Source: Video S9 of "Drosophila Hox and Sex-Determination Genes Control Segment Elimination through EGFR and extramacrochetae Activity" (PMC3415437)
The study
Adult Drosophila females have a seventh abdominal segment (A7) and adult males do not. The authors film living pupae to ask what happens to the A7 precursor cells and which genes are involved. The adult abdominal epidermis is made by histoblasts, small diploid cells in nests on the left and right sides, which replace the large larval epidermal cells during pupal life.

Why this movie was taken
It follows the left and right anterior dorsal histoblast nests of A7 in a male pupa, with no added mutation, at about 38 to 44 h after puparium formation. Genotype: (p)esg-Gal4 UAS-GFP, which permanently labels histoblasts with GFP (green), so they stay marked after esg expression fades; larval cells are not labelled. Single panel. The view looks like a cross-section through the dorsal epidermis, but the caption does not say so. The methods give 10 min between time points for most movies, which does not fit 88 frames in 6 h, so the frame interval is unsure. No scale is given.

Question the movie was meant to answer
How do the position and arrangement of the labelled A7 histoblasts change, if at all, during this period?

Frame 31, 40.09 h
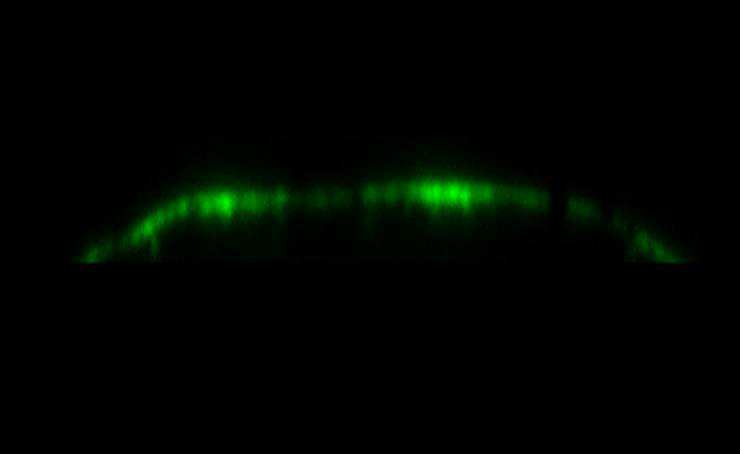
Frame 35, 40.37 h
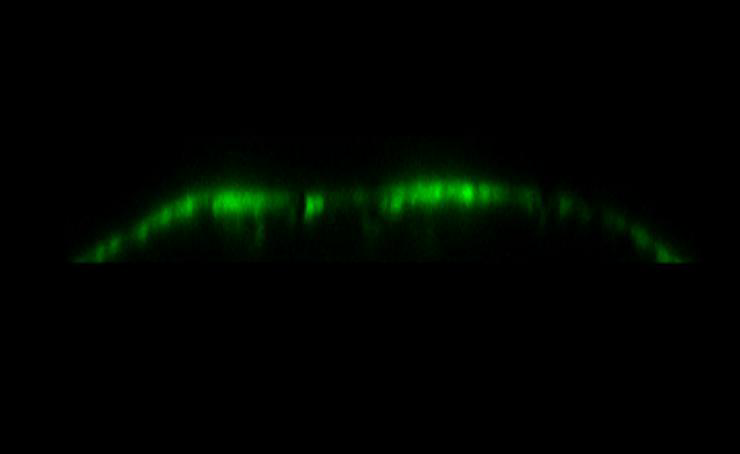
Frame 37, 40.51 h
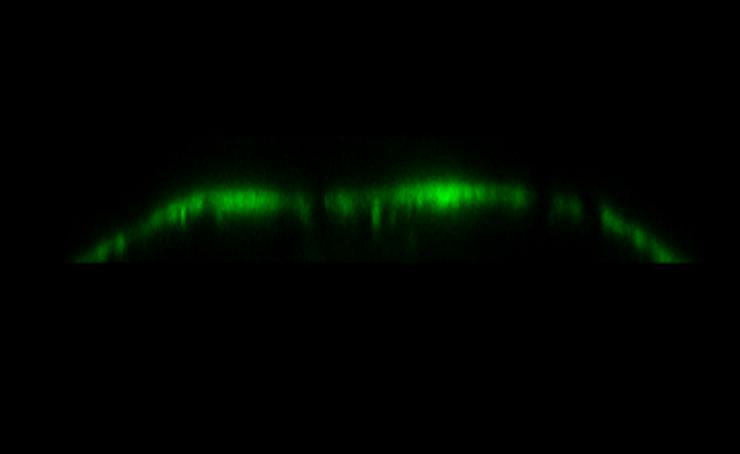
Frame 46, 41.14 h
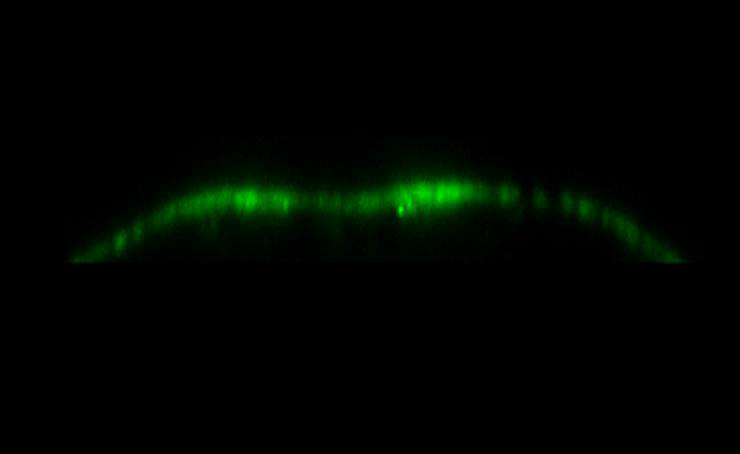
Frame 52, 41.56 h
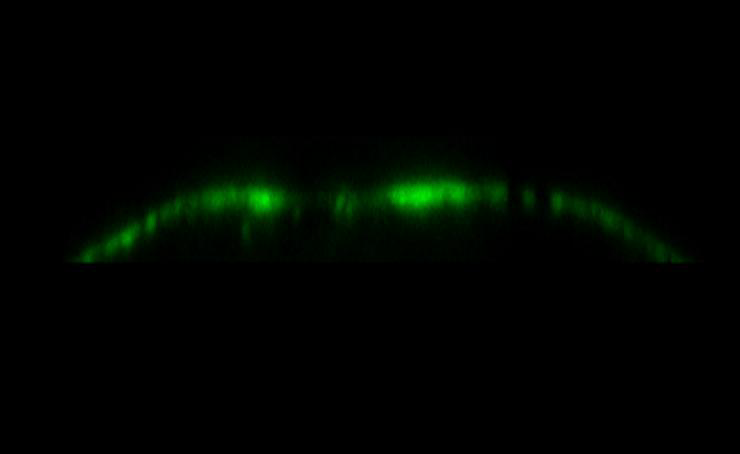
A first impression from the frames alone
Cells may flow through a bright zone that stays in place, so the stalled dense margin may not mean stalled cells. Seen: between about 40.0 and 42.6 h the centre of the brightest zone on the right hardly moves. Lateral to it, the unlabelled breaks drift steadily medially. Medial to it, a series of basal columns, which may be successive members of one group, also moves medially from the sheet's medial part into the join. The two drift rates look broadly similar by eye. Inference: the bright zone could be a standing region of tall, crowded or best-imaged tissue through which individual histoblasts pass, instead of a pile of cells that stopped. The notes read a non-advancing margin plus inflow as packing or loss at that margin. If cells pass through, the sink lies further medially, in the join itself. The bright zone also sits near the crest of the arch, so imaging depth could contribute to it.

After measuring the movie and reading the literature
Bright zone gathers tissue; it does not pass through
In one male fly pupa losing its seventh abdominal segment, labelled tissue slides from both sides into a bright patch, which narrows and loses signal, so for the part of the movie that could be tested the patch gathers tissue instead of letting it flow through.

No single cells can be tracked in this cross-section, no second pupa could be used as a repeat, and the left zone did not behave the same way throughout. What follows concerns the right bright zone of one pupa, mainly frames 48-66.

Male flies lose the seventh abdominal segment as its histoblasts leave the surface. The first reader asked whether the bright zone is a standing region through which cells pass toward the midline.

The description is partly right. On kymographs along the curved sheet a lateral break moves medially at about -1.3 px/frame. The zone is nearly still only in frames 48-66; before and after it moves medially. Of five basal columns followed, four moved medially, at 1.3 to 2.5 times the speed of the break, and the fifth track was probably lost. One column passed the midline. Columns are therefore poor proxies for movement of the sheet.

The decisive test is motion inside the zone. In frames 48-66, 12 of 12 overlapping core windows fit standstill better than the flow-through speed. The lateral flank moves medially and the medial flank laterally, and filter choice changes little apart from one noisy site. An injected texture moving at flow-through speed was recovered. In frames 31-47 only 7 of 12 windows fit standstill and correlation is often weak, so brief early passage is not excluded; in frames 67-86 only 4 of 12 do, because zone and texture then move medially together.

Five of five tracked spans over the zone shrink from 60 to 25-36 px and keep 35-49% of their signal. Five of five lateral spans keep roughly their length and gain signal. Tissue converges here and signal disappears here. That cells leave basally is inferred: basal spots lie mostly under and medial to the zone, and the authors mark delaminating cells in this movie. Movement out of the section could cause part of the loss, and the lateral gain shows that signal is not a pure cell count.

The left zone first widens and only later shrinks. S4 and S6 could not resolve the question.

The paper already shows a histoblast bulge in cross-section and, in Abd-B Fab7 pupae, extrusion in two wide left and right regions with small apices. It does not measure flow. Convergence into a zone of cell loss is known from the fly notum. The flow-through reading is not supported; the remainder is a modest measured example of a known kind.

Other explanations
Flow-through standing zone (first reader), about 8%. For: lateral inflow; 4 of 5 columns move medially; early frames cannot exclude brief passage. Against: 0 of 12 core windows in f48-66 prefer -1.3; medial apical texture moves the other way; columns differ in speed from the sheet.
Tissue moving out of the section plane, or a projection effect, about 15%. For: one cross-section view, and Methods do not say how it was cut; A7 also shrinks along the body axis; lateral spans GAIN signal (125-183%), so signal per span depends on more than cell number. Against: lateral spans keep their length.
Imaging depth at the arch crest as the whole cause, about 2%. For: zone is near the crest. Against: zone later moves with its texture while tissue ends stay fixed; depth does not make texture converge. A depth contribution to brightness is not excluded.
Basal columns as loose delaminated cells, debris or blood cells carrying it: compatible with the best explanation, untested.

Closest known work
PMC3415437 (source, opened): nearest. Same tissue; bulges and paired extrusion regions already described. New here: only the measured two-sided flow and span shrinkage at one zone.
PMC12992536 (opened in passages): fly notum, flow converging on a crowded midline where cells are eliminated; same principle, other tissue, single midline zone.
PMC3314956 (opened in passages): A2 histoblasts move to the midline while larval cells migrate, constrict and delaminate; not male A7 histoblast loss.
PMC12185762 (search opening only): crowding relieved by apical shrinkage.
Nothing found that measures A7 histoblast flow into or through an extrusion zone.

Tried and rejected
Dynamic-programming tracks jumped to the strong breaks and were discarded. The local follower lost break 2 and the f36-50 column. Semblance in the join (x=340-400), and much of the core in f31-48, is near null and not used. S4 patch matching hit its search limit and its wider kymograph search was inconsistent. S6 matching was too weak. The left zone as a replicate failed as a clean repeat: it shows late shrinkage only, after early widening.

